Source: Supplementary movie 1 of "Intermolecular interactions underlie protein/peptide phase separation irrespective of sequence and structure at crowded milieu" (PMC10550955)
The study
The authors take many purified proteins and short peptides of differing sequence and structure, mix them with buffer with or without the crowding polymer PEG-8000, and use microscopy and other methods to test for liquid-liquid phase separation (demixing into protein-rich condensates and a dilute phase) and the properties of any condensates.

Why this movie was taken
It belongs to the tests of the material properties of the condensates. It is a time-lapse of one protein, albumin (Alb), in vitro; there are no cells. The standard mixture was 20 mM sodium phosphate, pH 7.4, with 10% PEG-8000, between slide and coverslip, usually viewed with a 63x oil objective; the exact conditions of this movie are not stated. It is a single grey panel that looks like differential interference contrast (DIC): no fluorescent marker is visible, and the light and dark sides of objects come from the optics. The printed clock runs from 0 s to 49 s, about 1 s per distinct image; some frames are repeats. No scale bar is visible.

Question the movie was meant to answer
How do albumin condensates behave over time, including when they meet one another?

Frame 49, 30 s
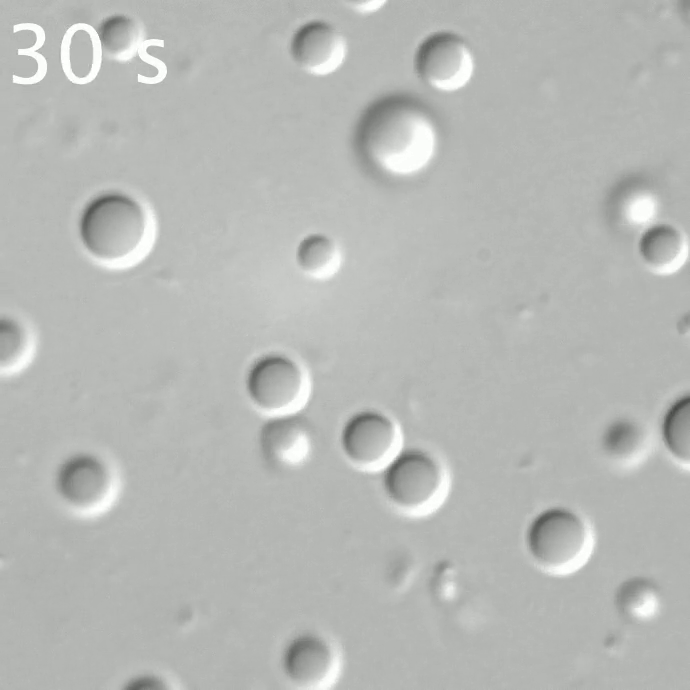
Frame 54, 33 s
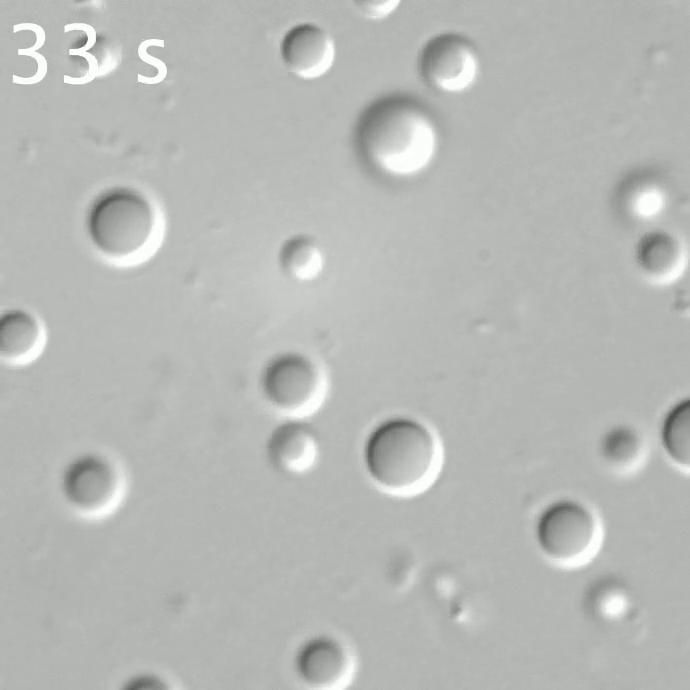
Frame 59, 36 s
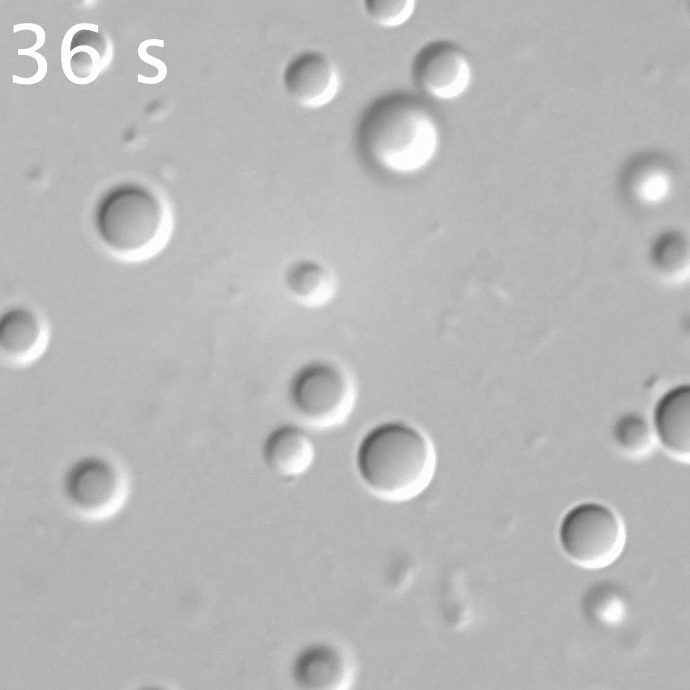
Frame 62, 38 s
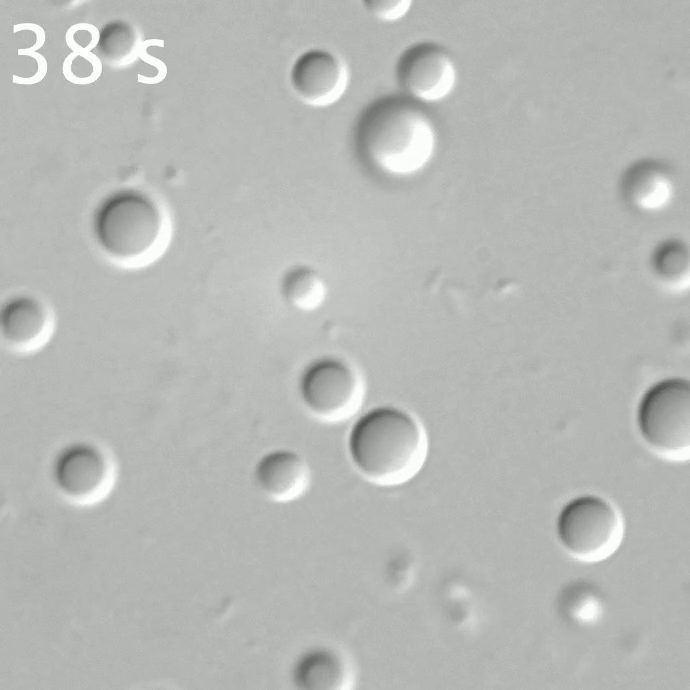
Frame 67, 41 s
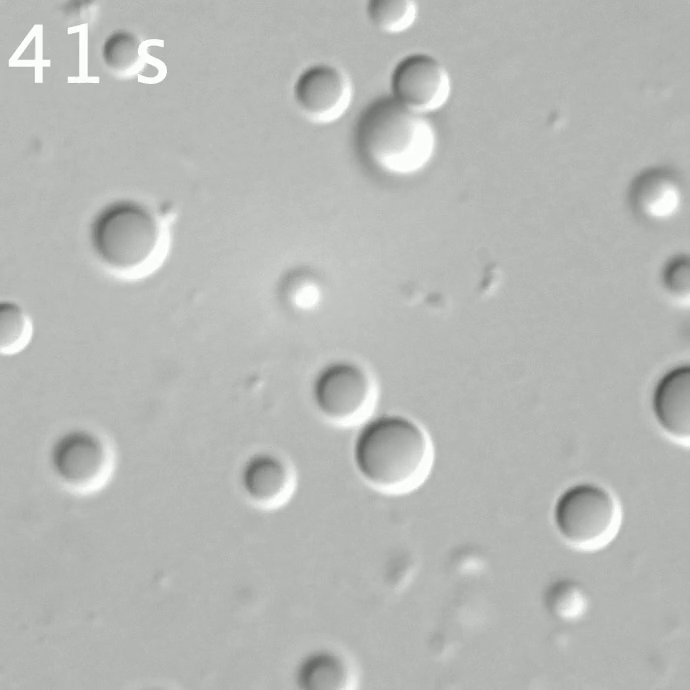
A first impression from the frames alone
Fusing pairs wait unequal times in apparent contact, then relax too fast to sample. Seen: two pairs rest edge to edge, round and without a neck, for about 3 s and about 7-8 s. Each is then replaced by one smooth droplet within about one image interval. Established: coalescence needs the film of dilute phase to drain and rupture before capillary flow can round the pair. Inference: a variable barrier at the interface, not flow inside the dense phase, seems to limit fusion. The barrier could be slow drainage through viscous PEG solution or charge repulsion between albumin surfaces. The longer wait belongs to the larger pair, so drainage that depends on size competes with chance rupture. Two events cannot separate these.

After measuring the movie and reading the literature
Droplets that seemed to touch were mostly apart
Two pairs of ovalbumin droplets that look as if they rest against each other for seconds before merging are, by measurement, still separated by a closing gap for most of that time, although a true wait of up to about three seconds remains possible in one of them.

No test here shows when the surfaces truly meet; that needs three-dimensional or faster imaging. What can be tested is whether the droplets look joined while still apart.

When two liquid protein droplets meet, the solution between them must be squeezed out before they merge. The first reader saw two ovalbumin pairs resting edge to edge for about 3 s and 7-8 s, then merging almost at once, and inferred a surface barrier.

Both mergers are real and conserve volume. The second is partly caught: frame 75 superposes the unfused pair and a fainter elongated shape, while isolated droplets there are not doubled. Rounding was complete by the next image. Such speed is ordinary for other condensates.

The long contact is not confirmed in either pair. Fits give in-plane gaps of 5.9, 4.1, 5.2 and 0.4 px before the first merger, and 14.1, 9.0, 12.4, 11.8, 7.9, 3.2, 3.6 and 2.0 px before the second; fixing the radii changes little. Real droplets pasted at known gaps were measured to 1 px, and gaps of 4-6 px look closed. A height difference can only widen a gap. Contact can thus last under about 2 s in the first pair and up to about 3 s in the second, or not at all.

The ubiquitin movie agrees in 3 of 3 fusing pairs: gaps are open while the pair looks joined. One pair (A) could not be calibrated. A control in the albumin movie shows one droplet overlapping a defocused one by up to about 16 px and moving away unfused.

Some measurements go against a pure no-wait reading. In 2 of 5 pairs the last three images are within 4 px of contact. Free diffusion with instant fusion fits the dwell poorly at one plausible step size (P about 0.004 and 0.03), better at a smaller one (0.04 and 0.23), with thresholds chosen afterwards. The last approach may be slowed; lubrication and height offsets would suffice, but this cause is inferred. Charge, chance rupture and a size trend are untested.

The paper says only that droplets fuse on contact. Its still figures show albumin rounding over tens of seconds, unlike the movie; I found no comment on this. Seconds-long drainage waits are known for oil drops.

Verdict: fast fusion confirmed; the unequal contact waits are largely blur and projection, with a brief true wait not excluded.

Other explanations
1. True-contact barrier (film rupture, charge) lasting seconds. For: albumin pair 2 and Ub C spend three images at 4 px or less; low null probabilities. Against: 3 of 5 pairs have at most one such image, and Ub C was still closing (4.0, 1.5, 0.0). About 0.15. Charge is untested: salt and pH do not vary in these movies.
2. Lubrication drainage at resolvable gaps. For: near-contact gap steps look smaller than the far-gap SD of 5.7 px, few points. Compatible with the best explanation; about 0.5 as a contributor. It keeps part of the first reader's drainage idea, but before contact.
3. Height offset. For: the top pair; unequal blur in pair 2, 3.3-4.5 against 2.7-3.3. About 0.5 as a contributor.
4. Size-dependent wait. Albumin pair 2 and Ub C are large and linger, but Ub A and B are also larger than albumin pair 1 and do not. Five pairs, two proteins: no trend can be claimed.
5. Video artefact. Repeats removed; f75 composite is local to the fusing pair. Rejected.

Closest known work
PMC11140758, nearest, passages read: times residence at an interface before coalescence; drainage gives seconds-long waits and charge lengthens them for oil drops. Same: the claimed mechanism. Differs: bubbles and fluorocarbon oil, buoyancy-driven onto a flat interface.
PMC8514506, passages read: condensate rounding in about 30 ms to 1.8 s at R 3 um. Same: fast rounding is ordinary. Differs: no waits in the passages read.
PMC11788481, passages read: simulated barriers and arrest in sticker-spacer condensate fusion.
PMC11053090 opened for one term, abstract only returned; PMC10935546, PMC8811844 seen as search abstracts only: condensate charge, repulsion, arrested coalescence.
Left as new: nothing established. Contact waits for ovalbumin/PEG condensates were not found in 8 searches, and this movie does not measure them.

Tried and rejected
Frame blending as the cause of f75: rejected. First top-pair fit failed from bad start positions, redone. Free-blur fits of fused Ub drops diverged; redone with fixed contrast, R 46 for A (predicted 46.8), 58 for B (predicted 58.4). First Ub gaps were 0-3 px too wide compared with isolated radii; replaced by a check for B and C, which weakened my reading for C. Gaps in micrometres not given: no scale bar or pixel size. Size scaling or exponential waits: too few events. Side note, not pursued: in the Ub movie fused drop B is gone in the last image while the new drop (R about 61) matches pair C alone (62.1).

